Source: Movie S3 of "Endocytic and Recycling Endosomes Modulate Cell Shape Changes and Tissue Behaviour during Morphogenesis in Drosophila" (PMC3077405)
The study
The authors film living Drosophila embryos during dorsal closure, the stage when a gap in the dorsal epidermis, filled by a second epithelium called the amnioserosa, is normally closed. They use dominant negative forms of Rab5 (to block endocytosis) or Rab11 (to block recycling), in the amnioserosa, the epidermis or both, and test what each does there.

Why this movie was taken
It is one of two movies of embryos with dominant negative Rab5 expressed in the amnioserosa (the GAL4 driver named for this tissue is c381GAL4). The single grey channel is DE-Cadherin-GFP, expressed in all cells and used as a marker of apical cell membranes; the Rab5 construct itself is not shown by a colour. One panel, embryo mounted dorsal side to the glass. Stage 13 embryos were imaged by confocal, about 50 sections 1 µm apart every 2 min at 24°C. Printed clock 0 to 298 min; scale bar 50 µm.

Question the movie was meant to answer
When Rab5 is blocked in the amnioserosa, what do the membranes and apical areas of its cells do over time, and what happens to the gap?

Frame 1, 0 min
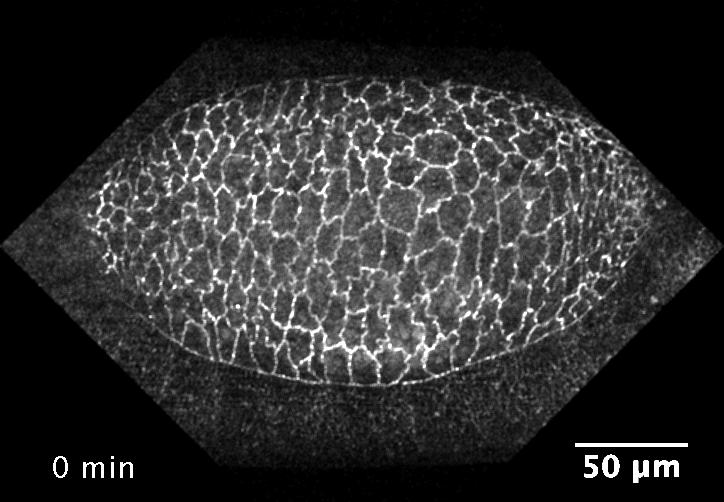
The amnioserosa, a single sheet of large, flat cells, spans the dorsal gap and has not yet contracted, so closure is still ahead. In normal dorsal closure these cells pulse and gradually shrink their apical surfaces through actomyosin contraction. That pulls the flanking epidermis toward the midline, helped by an actin cable at the epidermal edge and by zippering at the two ends of the gap.

A shrinking apical face needs less membrane, and its adherens junctions must shorten. Endocytosis through Rab5, which drives fusion into early endosomes, is a plausible way to remove that surplus and turn over E-cadherin. Dominant negative Rab5 in the amnioserosa tests this idea, while the epidermis is left largely untouched.

DE-Cadherin-GFP outlines a continuous sheet roughly 250 µm long, with many cells about 10–20 µm across. Cells near the middle are broad, and those at one end are narrow and crowded. Many junctions are beaded and wavy, especially toward the flanks, while others are fairly straight. Waviness suggests slack or excess junction length, but early wild-type amnioserosa also has wavy junctions, so one frame cannot pin it on Rab5. The epidermis is hard to identify, probably because the flanks curve out of the imaged depth, so the sheet's smooth outline may not be the true tissue boundary.

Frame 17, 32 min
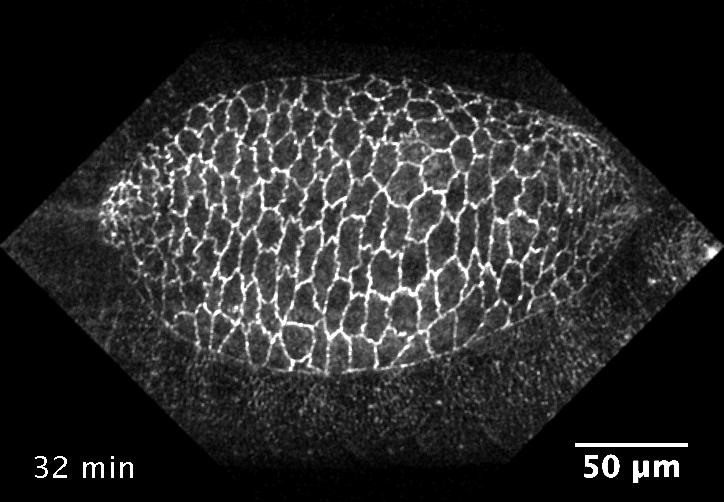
The amnioserosa's junctions straighten while the gap narrows only slightly and its cells do not yet shrink. Cell borders that were ragged and beaded, especially toward one flank, become straighter, continuous DE-Cadherin lines: the share of central borders that are clearly wavy falls from about a fifth to under a tenth. Many central cells now look like polygons elongated across the gap, with apical areas still around 140–160 µm². This progresses gradually, with some cells still wavy at 32 min. The sheet's widest span drops by only about 5%, with one flank moving inward by roughly 6 µm.

Because the cells straighten without losing area, the sheet is probably being drawn taut between the two flanks, more than it is contracting; actomyosin could still contribute. Laser cuts elsewhere show that straighter amnioserosa junctions carry more tension (PMC6291457). Junctions of a control embryo in the same study also go from wavy to straight as closure begins. The early waviness was therefore not a fixed surplus of membrane, and Rab5 inhibition has not prevented the sheet from coming under tension, though its dose may still be rising. Stronger junctional DE-Cadherin could reflect reduced removal, but a change in depth could also contribute.

At one end, cells crowd into a tight cluster beside a faint midline streak, possibly an early canthus where zippering would begin.

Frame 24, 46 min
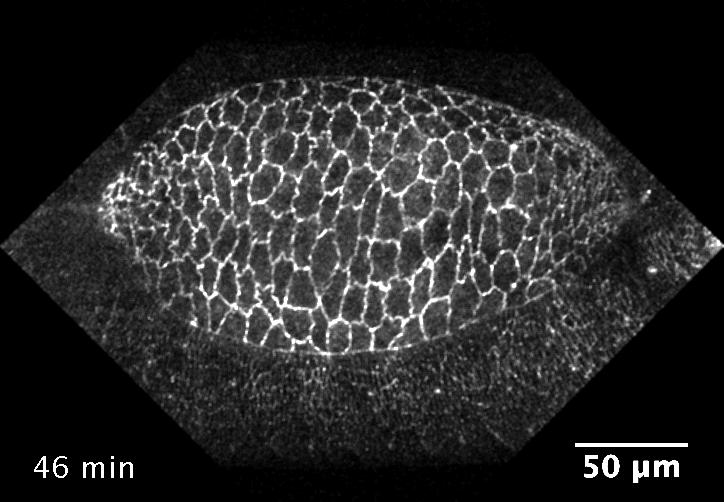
The gap is now clearly narrowing, so the amnioserosa can still contract with Rab5 inhibited. Its widest span falls from about 131 to 122 µm over 14 min, mostly as one flank moves inward; slight rolling of the embryo could exaggerate that asymmetry. The length barely changes, so the flanks are converging with little visible zippering.

Individual amnioserosa cells change shape out of step, some broadening while neighbours narrow. This fits the pulsed actomyosin contractions known from wild type, though a few cells at these intervals cannot establish a rhythm. Straight junctions sit beside kinked ones, including near the advancing flank, so tautness is local and changing. Those kinks could be membrane not removed as cells narrow, but wild-type cells also buckle when they pulse.

Outside the sheet, fine DE-Cadherin striations now suggest narrow epidermal cells aligned toward the gap. With the smooth edge line, they make the outline more likely to be the true leading edge than I first allowed.

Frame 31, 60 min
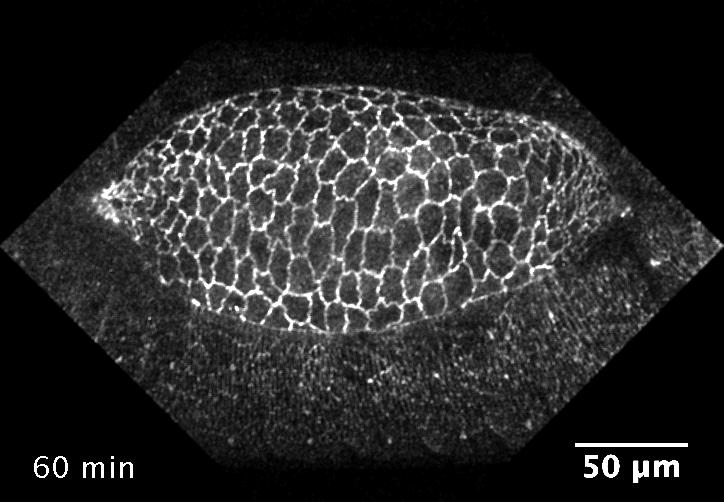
The amnioserosa keeps contracting, and somewhat faster: the gap's widest span falls from about 122 to 110 µm in 14 min, compared with 9 µm in the previous 14. Both flanks now move inward, though still unequally, so rolling alone does not explain the narrowing.

Amnioserosa cells beside the leading edges become shorter across the gap, forming a compact row along one flank and flattening parallel to the edge on part of the other. Many central cells remain broad. Marginal cells may be constricting first or tucking beneath the epidermis, as in wild type, or simply tilting out of view.

One end of the gap sharpens from blunt to pointed as the flanks converge around its crowded cells, supporting an emerging canthus. The length barely changes, so zippering is not yet shortening the gap.

Some junctions straighten while others kink, with no clear build-up of wavy membrane. Blocking Rab5 has therefore not visibly stalled contraction at this stage, though residual Rab5 activity could be enough.

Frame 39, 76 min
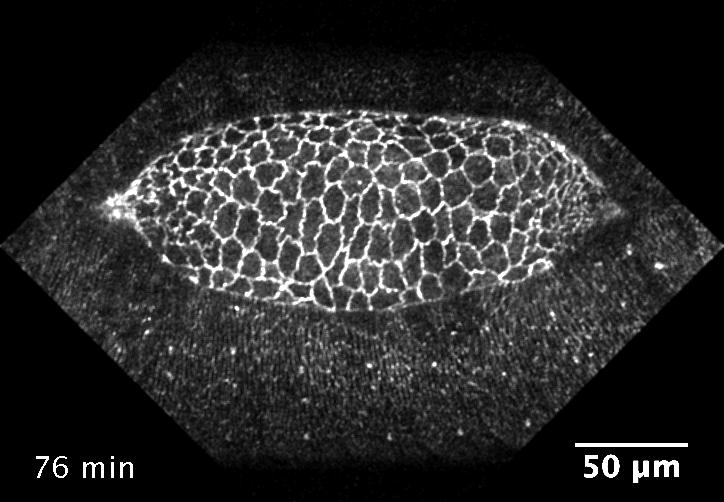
The amnioserosa is contracting faster, and the gap is closing from both sides. Its widest span falls from about 110 to 88 µm in 16 min, roughly 1.4 µm/min against 0.8 in the previous interval. The two leading edges now advance by similar amounts, about 10–12 µm each, so the earlier asymmetry was not lasting. The gap shortens by only a few percent, so zippering still contributes little.

The contraction has spread inward: central amnioserosa cells that spanned the gap as long polygons are now shorter, their typical apical area falling from about 135 to 110 µm², and marginal cells are more compressed. Epidermal striations point toward the gap on both flanks, consistent with cells elongating as they are drawn dorsally.

Several central junctions become jagged and stay so, but most remain as straight as before, so junction length across the middle of the sheet still keeps pace with the shrinking area. The jagged ones could be surplus junction that Rab5-dependent uptake would normally remove, but wild-type pulsing also buckles junctions. Any such surplus has not slowed closure so far.

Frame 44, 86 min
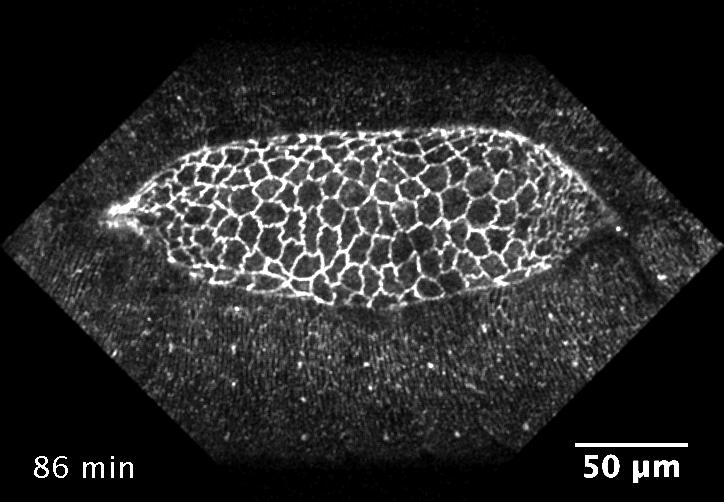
The amnioserosa keeps contracting at a similar rate, so blocking Rab5 has still not stalled closure. The gap's widest span falls from about 88 to 76 µm in 10 min, roughly 1.2 µm/min. One leading edge appears to do most of the moving, but both canthi shift about 3 µm the same way. The embryo has therefore probably drifted or rolled, and the true advance is closer to equal on the two sides.

Amnioserosa cells along one flank flatten further into thin rows parallel to the edge, whereas several central cells stay broad and rounded. Some of that flattening may be tilt as the margin curves under the epidermis.

At the crowded end, the leading edges draw into a narrow, DE-Cadherin-rich beak, suggesting that zippering is being set up there, yet the gap shortens by only about 1%.

A group of narrow central cells now has strongly zigzag borders, some persisting through the interval. They are an exception: most central junctions are as straight as at 76 min although apical areas have fallen again, to about 95 µm². The zigzags could be surplus junction waiting for uptake, but cells caught at the contracted phase of a pulse would look the same, and there is no build-up across the sheet.

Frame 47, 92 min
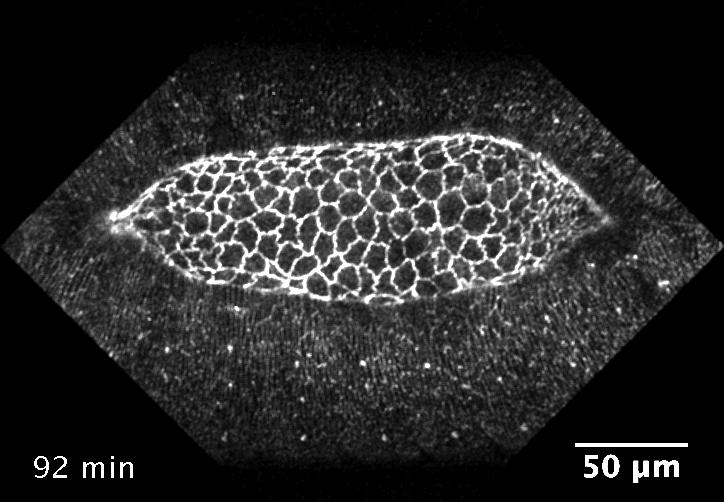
The amnioserosa keeps drawing the gap closed, but its individual cells do not shrink steadily. The widest span falls from about 76 to 71 µm in 6 min, close to the recent pace given the error over so short a time. Marginal amnioserosa cells on the faster-moving flank are reduced to thin slits along the leading edge, probably by compression plus tilting or tucking under the epidermis.

In the central group with zigzag borders, two or three narrow cells re-expand into smoother ovals, while a neighbour collapses into a small, star-shaped cell with crumpled junctions. Buckling here therefore follows contraction and partly reverses on relaxation, as in normal pulsing, although blocked uptake could still exaggerate it.

At the crowded canthus, two DE-Cadherin-rich arms draw together into one point, but the gap does not measurably shorten, so zippering has not yet begun to close it from that end.

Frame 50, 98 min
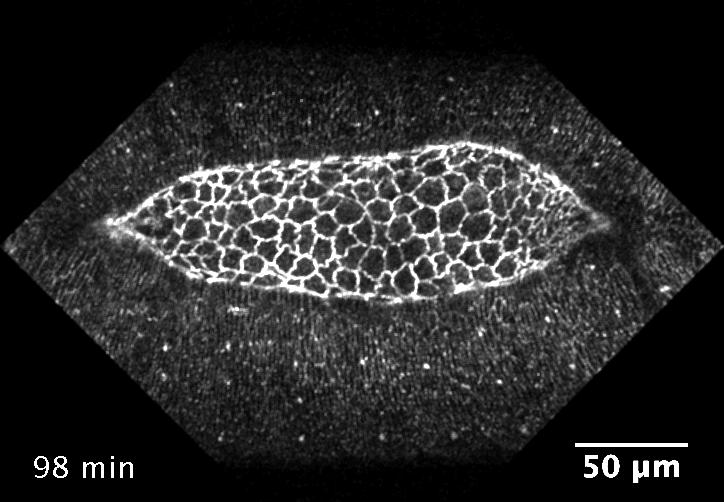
The amnioserosa continues to draw the gap closed, now unevenly along its length. The widest span falls from about 71 to 67 µm in 6 min, while mid-gap it narrows by roughly 7 µm. One leading edge has straightened and even dips slightly inward mid-gap, leaving a lagging bulge toward one end. Local differences in amnioserosa pull or edge tension could produce this. Both canthi again drift about 2 µm the same way, so that flank's lead is exaggerated.

In the central group, the star-shaped cell partly re-expands but keeps jagged borders, while neighbours that had just rounded into ovals narrow and crumple again. Shape changes that reverse within minutes favour pulsing, although persistent zigzags in the recovering cell still allow for some excess junction. Marginal cells on the faster flank are compressed into an even thinner band of DE-Cadherin.

The gap still does not shorten, so narrowing comes from the flanks and not from zippering.

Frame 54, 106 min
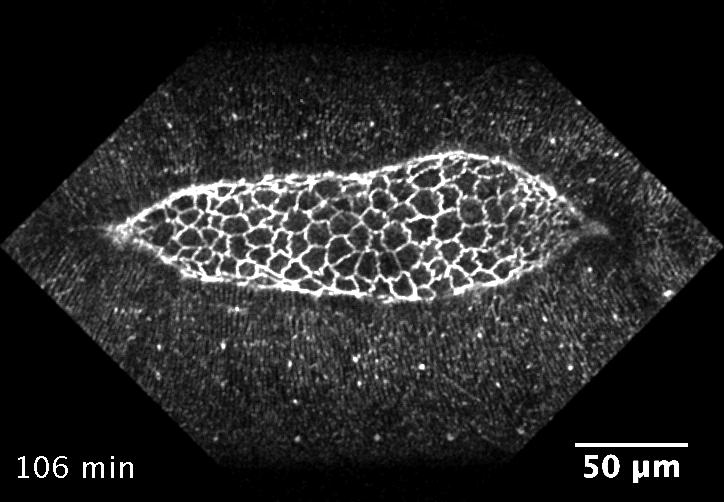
The amnioserosa keeps shrinking the gap, with the unevenness along one leading edge now deepening. Mid-gap it narrows by about 7 µm in 8 min, against roughly 4 µm at the widest point, which sits in the lagging bulge. The edge between them becomes a bright, concave DE-Cadherin line, where the marginal amnioserosa cells are squeezed to slits. Stronger local contraction is a likely cause, though uneven edge tension could do the same. Both canthi drift 2–3 µm the same way, so the apparently stationary opposite edge is also advancing.

Near the centre, neighbours converge as wedge-shaped cells around a small, narrowing apex, as expected if one cell constricts and pulls on those around it. Nearby, a jagged, narrow cell shrinks progressively to a star with crumpled borders, while rounder neighbours stay smooth. Its zigzags persisted throughout, which fits junction shortening lagging behind area loss, but does not show that Rab5 inhibition is the cause.

Gap length hardly changes. A faint streak beyond the crowded canthus could be a short seam.

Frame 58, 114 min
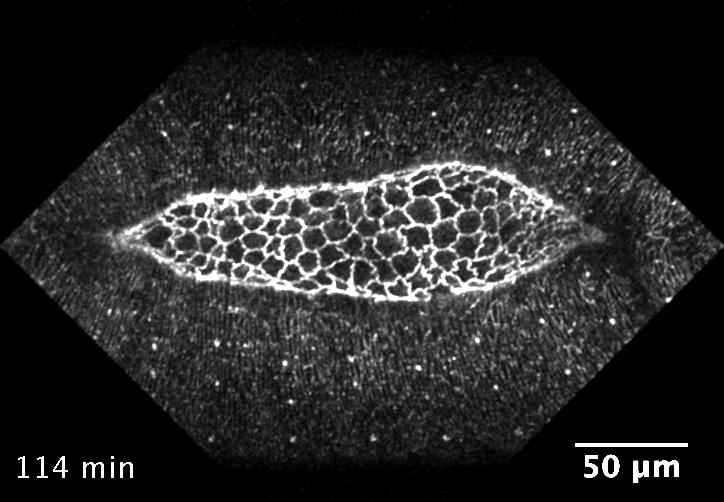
The amnioserosa keeps closing the gap, but more slowly than the peak pace of about 1.2–1.4 µm/min. The widest span falls by about 4–5 µm in 8 min, to roughly 58 µm, and mid-gap narrows by a similar amount, so the uneven shape persists without deepening much. Both canthi drift 2–3 µm the same way, so both edges are probably still advancing. Length changes by only about 1%, so zippering is still minor.

The wedge-shaped cells around the narrow apex lose their radial arrangement within a few minutes, so that convergence was probably a transient pulse. Nearby, large smooth cells persist or broaden while marginal cells beside one leading edge shrink and crumple into small, jagged outlines. Their borders buckle as apical area falls, consistent with surplus junction, though pulsing could do the same.

Beside that cluster, a short stretch of the DE-Cadherin edge line becomes clearly interrupted. Local tucking or tilting is a plausible cause; a tear cannot be excluded, but the surrounding sheet does not recoil.

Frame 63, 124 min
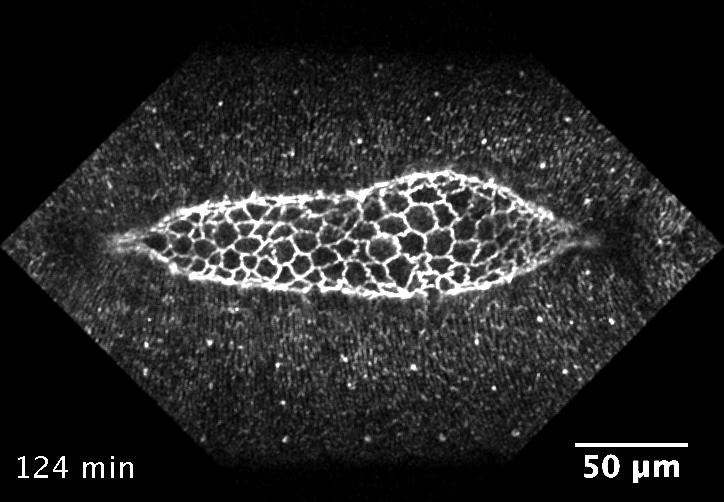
The amnioserosa is still closing the gap, but more slowly: the widest span falls from about 59 to 55 µm in 10 min, and mid-gap narrows by a similar amount. Both canthi drift about 2 µm the same way, so the edge that barely moves is really advancing. The slowing is not what a normal embryo does at this width: in a control embryo of the same study, the gap goes from about 55 to 30 µm in 20 min, still above 1 µm/min. It is therefore probably an effect of blocking Rab5, which could limit further apical shrinkage, though one control cannot exclude variation between embryos.

The interrupted edge line largely reconnects, leaving a small notch while nearby cells fold into a persistent crumpled cluster. This makes the tear I left open unlikely and favours local tucking or tilting.

Contraction is patchy. In the bulge, a cell beside a large smooth one becomes star-shaped with jagged borders. Near the centre, another stays round and smooth, with diffuse DE-Cadherin across its apical face, probably because it domes upward, though retained surface DE-Cadherin is possible.

At the canthus farther from the bulge, the arms lie close together over a longer stretch, but tip-to-tip length hardly changes, so effective zippering remains unproven.

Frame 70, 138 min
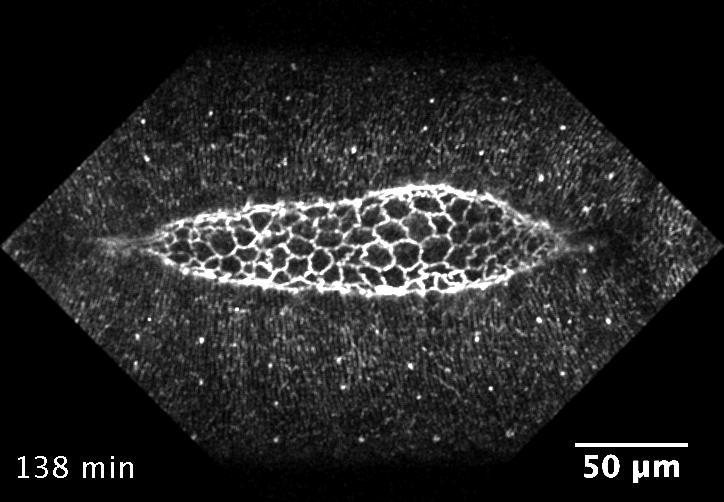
The amnioserosa is still closing the gap at the slower pace: the widest span falls from about 55 to 48 µm in 14 min (roughly 0.5 µm/min). The bulge flattens as its leading edge catches up. Both canthi stay nearly level while epidermal landmarks on the bulged flank advance about 3 µm and those opposite barely move, so this asymmetry is probably real.

The open gap shortens by about 3%, and the faint DE-Cadherin streak beyond the crowded canthus lengthens. Modest zippering is the likeliest cause, though marginal cells sinking from view could add to it.

The round cell with diffuse apical DE-Cadherin loses that look within minutes as it becomes narrower, which favours transient doming over retained surface protein. By contrast, small marginal cells stay crumpled: the cluster on the slower flank keeps convoluted junctions, and a border beneath the bulge becomes tooth-like and stays so for at least 6 min. Such persistence fits surplus junction awaiting uptake better than brief pulsing, but compression at the edge could also sustain it.

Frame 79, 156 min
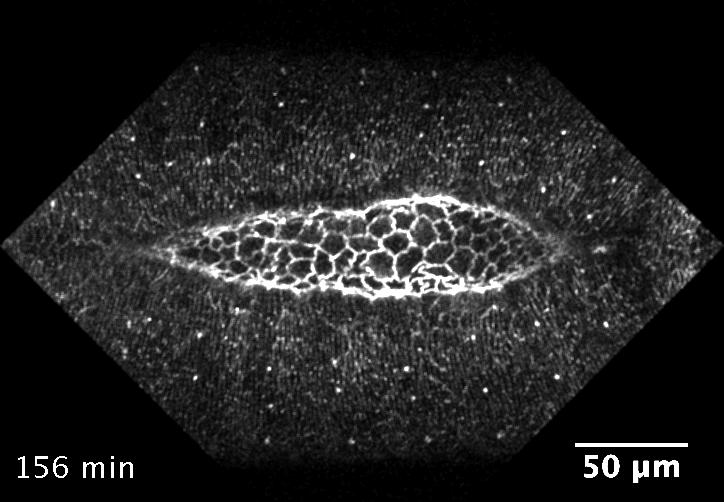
The amnioserosa is now closing the gap about half as fast: its widest span falls from about 48 to 43 µm in 18 min, roughly 0.25 µm/min, and mid-gap narrows by about 3 µm. Both canthi drift about 2 µm the same way, so the edge that seems to stand still or retreat is probably advancing slightly.

The cells in the middle of the sheet have stopped shrinking: their typical apical area is still about 76 µm², as it was near 114 min. The little narrowing that remains must come mostly from the margin, where rows of cells are squeezed flat or tuck out of view.

The cells by the edge below the bulge do not recover. Their tooth-like border deepens into a labyrinth of DE-Cadherin folds that lasts throughout the interval, far longer than a pulse. A control embryo at this gap width has small but smooth-sided marginal cells and no such labyrinth, and other amnioserosa cells with Rab5 blocked are known to keep ruffled junctions as they contract (PMC6291457). The folds therefore probably mean that junctions shorten less than apical area falls because uptake is limiting, though edge compression could still contribute. Neighbouring large cells stay open and mostly smooth.

The gap shortens by about 5%, mainly at the canthus farther from the bulge. Its seam-like streak fades and nearby cells dim, so zippering and sinking of the tissue out of view both fit.

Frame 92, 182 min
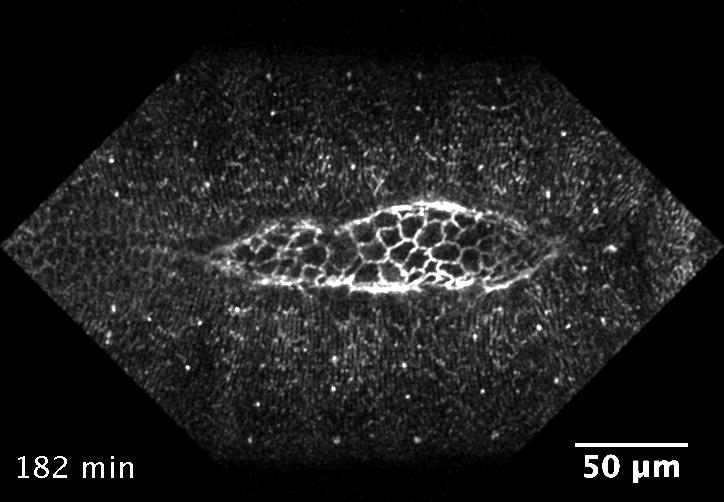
The amnioserosa now closes the gap very unevenly. Its widest span falls only from about 43 to 38 µm in 26 min, roughly 0.2 µm/min, while the edge of the sheet beside the bulge caves inward and narrows the visible gap there from about 36 to 24 µm. Epidermal landmarks on that flank advance only about 2 µm, so most of the notch is not epidermal progress. Around it, the edge line breaks and large amnioserosa cells dim, so the sheet probably sinks or tucks locally. Detachment from the epidermis cannot be excluded, but no recoil is visible.

The gap shortens by about 12%, almost all at the canthus farther from the bulge and mostly after 168 min. Nearby epidermal landmarks barely shift lengthwise, so drift does not explain it. A faint midline streak behind the retreating tip favours zippering, although marginal cells there also fade, as if sinking.

Beneath the bulge, large cells stay open beside persistently folded marginal junctions. Rab5-limited junction removal could contribute to this patchiness, yet zippering can apparently proceed while contraction slows.

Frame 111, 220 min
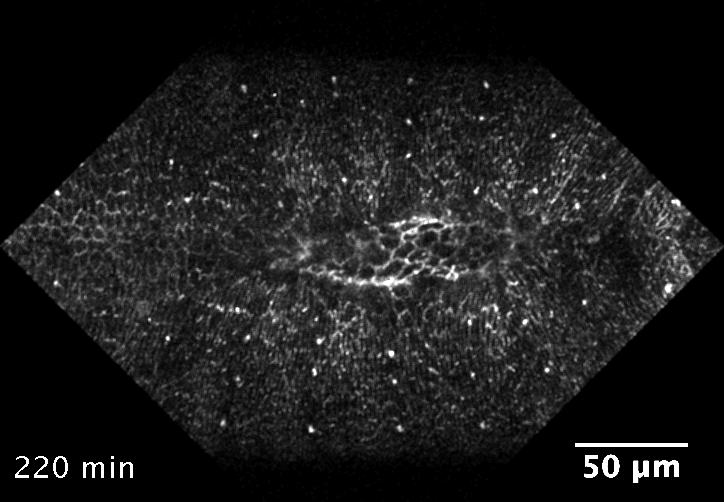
The gap now closes mainly from its ends. Its visible length falls from about 157 to 109 µm (some 30%), while the widest span drops from about 38 to 29 µm, still roughly 0.2–0.3 µm/min. Both canthi move inward, most at the one farther from the bulge. Epidermal landmarks drift the other way there, so drift does not create that retreat, though it exaggerates the advance of the opposite canthus.

Epidermal striations fan in toward both tips, and a puckered, DE-Cadherin-rich convergence forms at the farther canthus, as zippering would produce. Amnioserosa cells there blur and fade first, so some of the shortening is the sheet sinking from view.

Beneath the bulge, large cells stay open until about 208 min, then narrow into slanted, crumpled outlines, so Rab5 inhibition has delayed their shrinkage at most. Marginal folds still persist, fitting poor junction removal, but crowding could sustain them. The interrupted edge stays faint without retreating, which makes detachment less likely.

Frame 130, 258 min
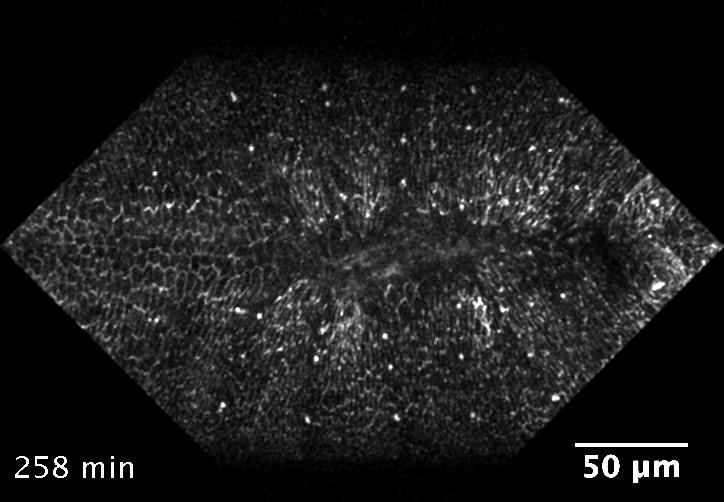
The amnioserosa now sinks from view, while the epidermis keeps advancing over it. Dimming spreads from the end farther from the bulge by 226 min, central cell outlines blur by about 232–240 min, and the DE-Cadherin-rich marginal folds fade last. By 258 min a diffuse haze remains, probably the contracted sheet lying deeper and out of focus. Fading of DE-Cadherin or cell loss could contribute; wild-type amnioserosa cells also internalise and die late in closure.

Epidermal landmarks on the two flanks converge by roughly 8–10 µm in these 38 min, about equally from both sides, so closure is slow but has not stopped. The striated epidermis has not visibly met mid-gap: its two sides remain roughly 20–25 µm apart. Behind the far tip, in contrast, rows of small polygonal epidermal cells now run unbroken across the midline, as expected where zippering has joined the two sides and stretched cells have relaxed. Much of the retreat at that end was therefore probably real closure.

Epidermal cells still fan toward the midline in puckered groups, suggesting uneven traction; a control embryo's flanks stay evenly striated as its gap seals. The marginal folds persisted until they faded, so whether they ever resolve cannot be judged.

